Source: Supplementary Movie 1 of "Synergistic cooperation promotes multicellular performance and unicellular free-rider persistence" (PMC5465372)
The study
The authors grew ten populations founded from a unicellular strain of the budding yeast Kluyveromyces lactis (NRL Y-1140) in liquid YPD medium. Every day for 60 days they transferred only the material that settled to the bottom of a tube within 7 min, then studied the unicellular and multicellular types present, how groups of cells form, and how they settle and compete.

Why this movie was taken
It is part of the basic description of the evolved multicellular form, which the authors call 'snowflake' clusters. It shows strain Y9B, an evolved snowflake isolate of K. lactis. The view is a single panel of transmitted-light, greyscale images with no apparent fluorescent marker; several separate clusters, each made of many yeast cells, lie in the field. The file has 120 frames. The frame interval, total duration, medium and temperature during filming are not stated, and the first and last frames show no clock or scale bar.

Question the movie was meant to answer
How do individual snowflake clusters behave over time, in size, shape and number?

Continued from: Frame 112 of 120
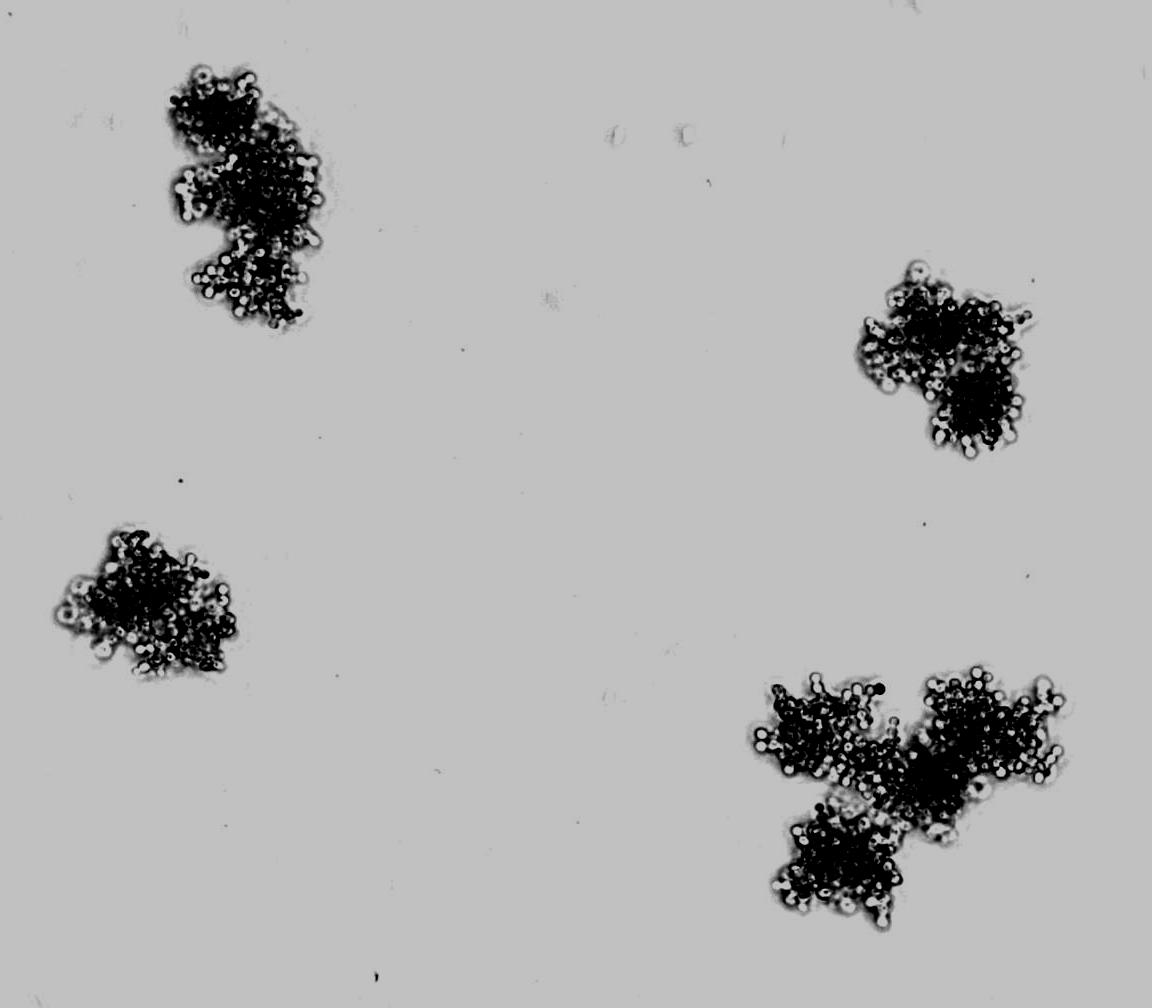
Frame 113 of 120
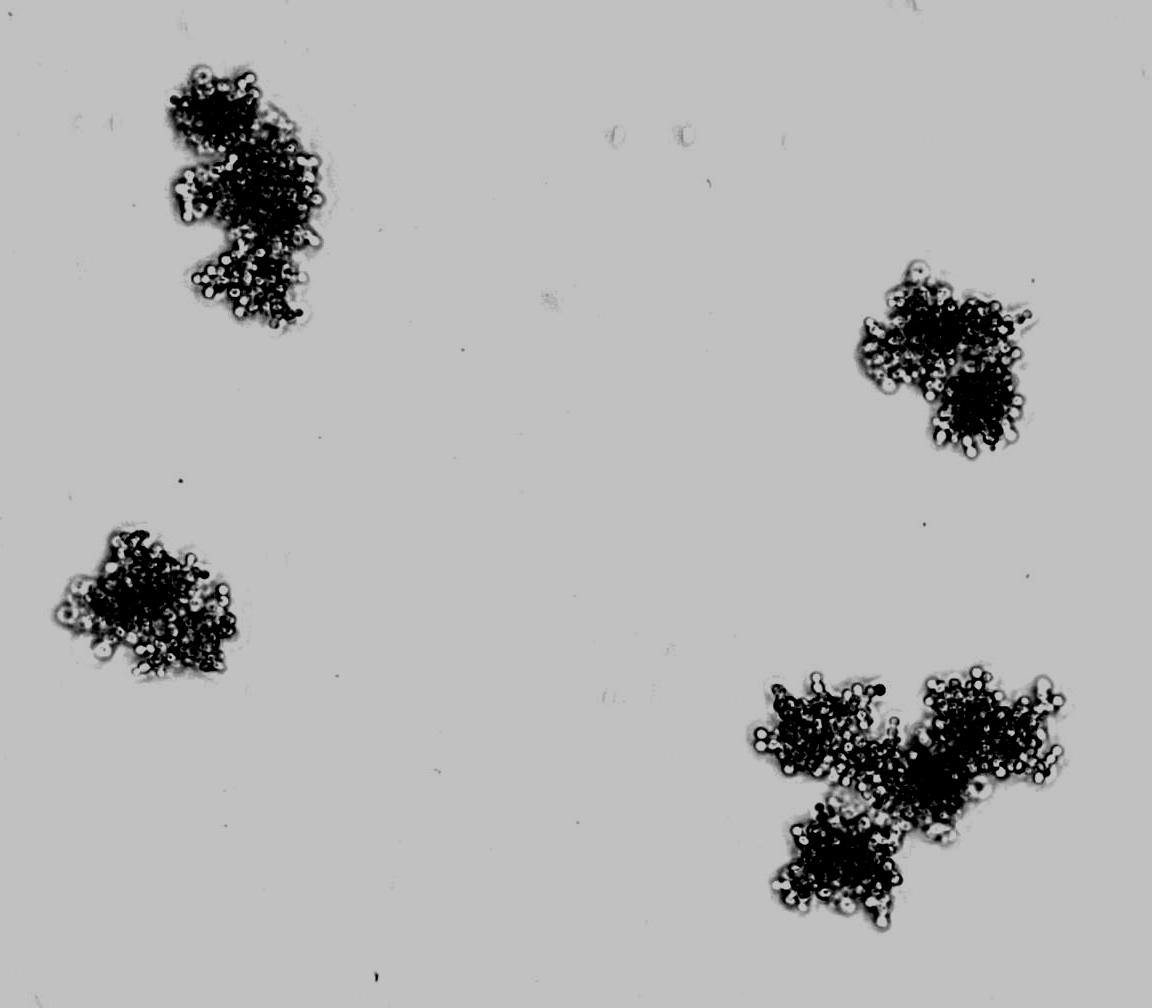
The clusters did not visibly change over this single frame step. The upper-right cluster's lower lobe keeps the compact, sharp-edged form it had after its second roll, and the same rounded cells line its rim and the notch beside the left branches. It has therefore come to rest rather than continuing to topple, probably because surviving mother-daughter junctions or jammed neighbouring cells now hold it.

The largest cluster's lobes also stay in register, down to individual cells at the tips of its branches and beside its core, and the other two clusters are equally still. One step is too short to show budding at this resolution, so the stillness does not mean that growth has stopped. It does show how slow growth is per frame compared with the earlier jumps, supporting the view that those jumps moved existing cells. There are still four clusters, and no propagule is free.

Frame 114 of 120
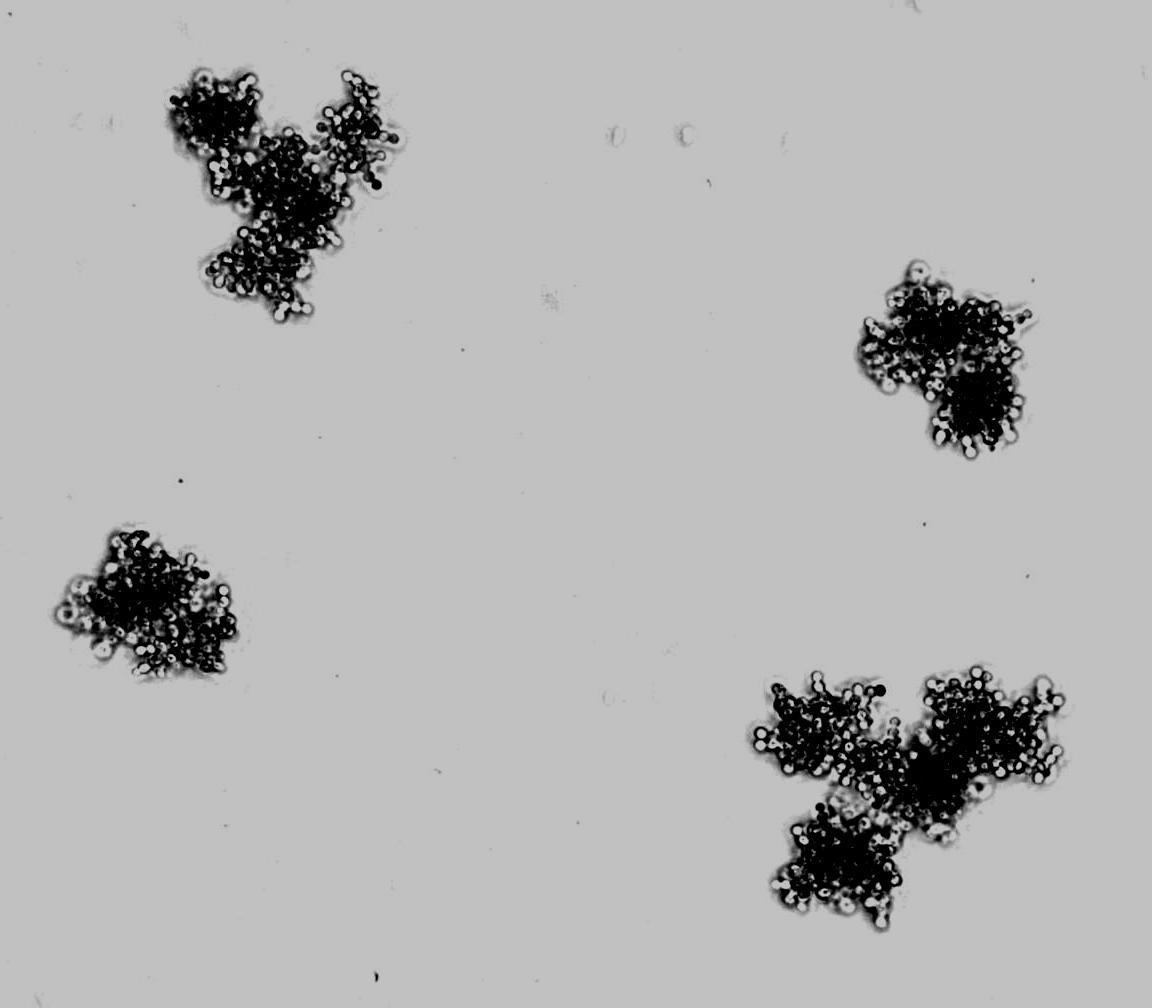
The upper-left cluster has probably ruptured again, splitting its middle mass and ending its quiet phase. In one step a branched group of dozens of cells appears beyond the middle's upper right side, joined to it by only a narrow contact. The middle shifts right by about two cell widths and turns clockwise, so that its left branch is carried across and rises to meet the top lobe, and the lower group tilts, bringing different cells at its tip into focus. The top lobe stays put. Budding cannot make so many cells in one step, so the group was probably stacked over or under the middle, including the blurred arm formerly beside the top lobe, and toppled outward when a strained mother-daughter junction failed or pivoted.

This cluster had been almost motionless for many frames, so visible creep gives no warning of a break; strain may build while crowded branches are jammed. The other three clusters hold still, favouring local strain over a current. The new group still appears to touch its parent, so no propagule is clearly free.

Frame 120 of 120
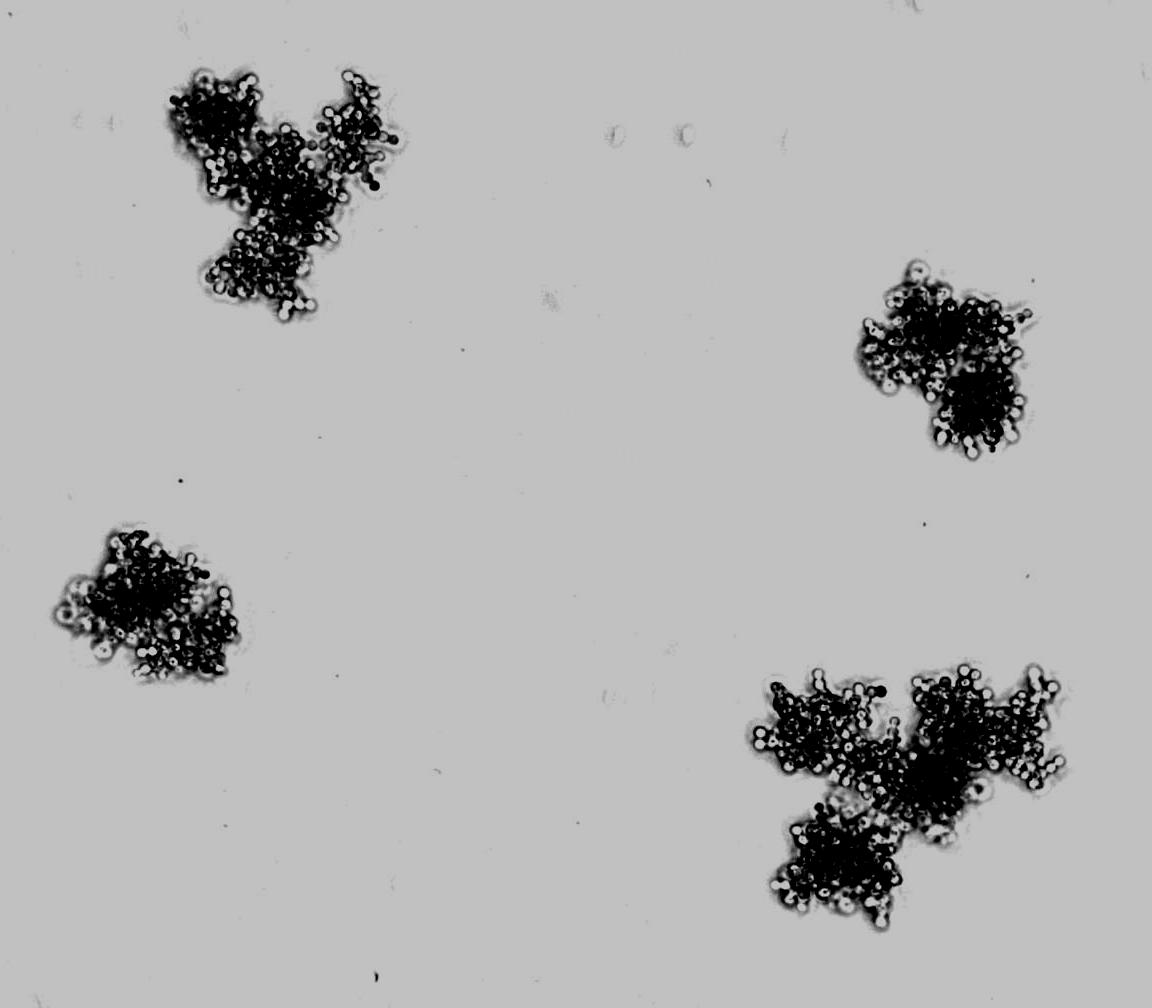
The largest cluster's right lobe has probably ruptured internally, soon after the upper-left cluster split. In one early step its inner half shifts left and darkens where branches overlap, while on its outer side the upper arm rises and the lower arm swings down and outward. The arms spread apart instead of turning as one body, so a junction within the lobe probably failed, or its branches pivoted on intact ones. The core and the other two lobes hold still, and the lobe then stops moving. A fractured part that later yields itself suggests that strain also builds inside would-be propagules.

The upper-left cluster's new group stays in place on its narrow contact, and the other clusters barely change. The movie thus ends with four clusters: they have expanded by probable growth and abrupt unfolding, and become more lobed, but no piece is clearly free. Full separation may need shaking or flow, which in still medium would be absent.

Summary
Snowflake clusters of K. lactis probably grow because daughters stay attached after budding, so each division adds a cell to a branching tree and crowds older branches until junctions strain. Other snowflakes from this experiment carry ACE2 or AIM44 mutations (PMC11227552). No clock is shown, so times are frame numbers. From frames 1 to 38, four clusters thickened and filled the gaps between arms without shedding cells, while their branches shifted and turned in small jumps, each at its own times. At frame 39 the largest cluster swung out a many-celled right lobe in one step, too fast for budding, so a mother-daughter junction probably failed. Its left lobe then turned on the core (45 and 55). Similar large jumps followed in the upper-left cluster (60 and 61), three clusters at once (67), the upper-right (68), the lower-left (74), the upper-left (79) and the largest (82). Apart from an upper-left shift at 88, little moved until the upper-right lobe rolled (100 and 107). The upper-left cluster unfolded a new group (114), and the largest cluster's right lobe spread (116). Every piece still appeared to touch its parent.

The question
The movie answers the question partly. Size and shape are shown clearly: the summed outline grows about 2.5-fold, by slow creep and abrupt unfolding, and most clusters become multilobed (compare frames 1, 39, 73, 97 and 120). Over a third of the gain comes in eleven single-frame steps, which expose existing cells, so outline overstates growth there; it may understate it between them, when cells can stack in depth. Number is not settled. Four clusters begin and four end, with up to four units in the largest and upper-left clusters, but no propagule is clearly free. The movie therefore supports growth followed by probable internal fracture into many-celled lobes, the likely first step of reproduction. Individual buddings, broken junctions and full release are not resolved.

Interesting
First, fracture and release look like separate steps: the largest cluster's right lobe stayed in contact from frame 39 to 120. Surviving junctions, flocculation or merely still medium could hold it; K. lactis snowflakes are described as flocculent (PMC13630254), whereas branch entanglement took hundreds of transfers to evolve in S. cerevisiae (PMC10611430). I am fairly confident of the persistence, but not its cause. Gentle flow, with and without a treatment that blocks flocculation, would test this.

Second, jumps are mostly independent between clusters, but at frame 67 three moved together while fixed specks and the fourth cluster stayed still. That coincidence is unlikely by chance, so a brief disturbance may have tipped clusters already under strain. Confidence is low with one such event. Many clusters, filmed with vibration monitored, would show whether it is real.

Third, displaced lobes themselves rearranged by 120, suggesting that would-be propagules also accumulate strain, while movement and outline growth between jumps both slowed late in the movie. Slower division or stacking in depth could explain the slowing. Confidence is moderate, since pivoting on intact junctions would look similar. Three-dimensional imaging with labelled bud scars and lineage tracing could count cells, locate the failed junctions and show whether older, deeper ones break first.

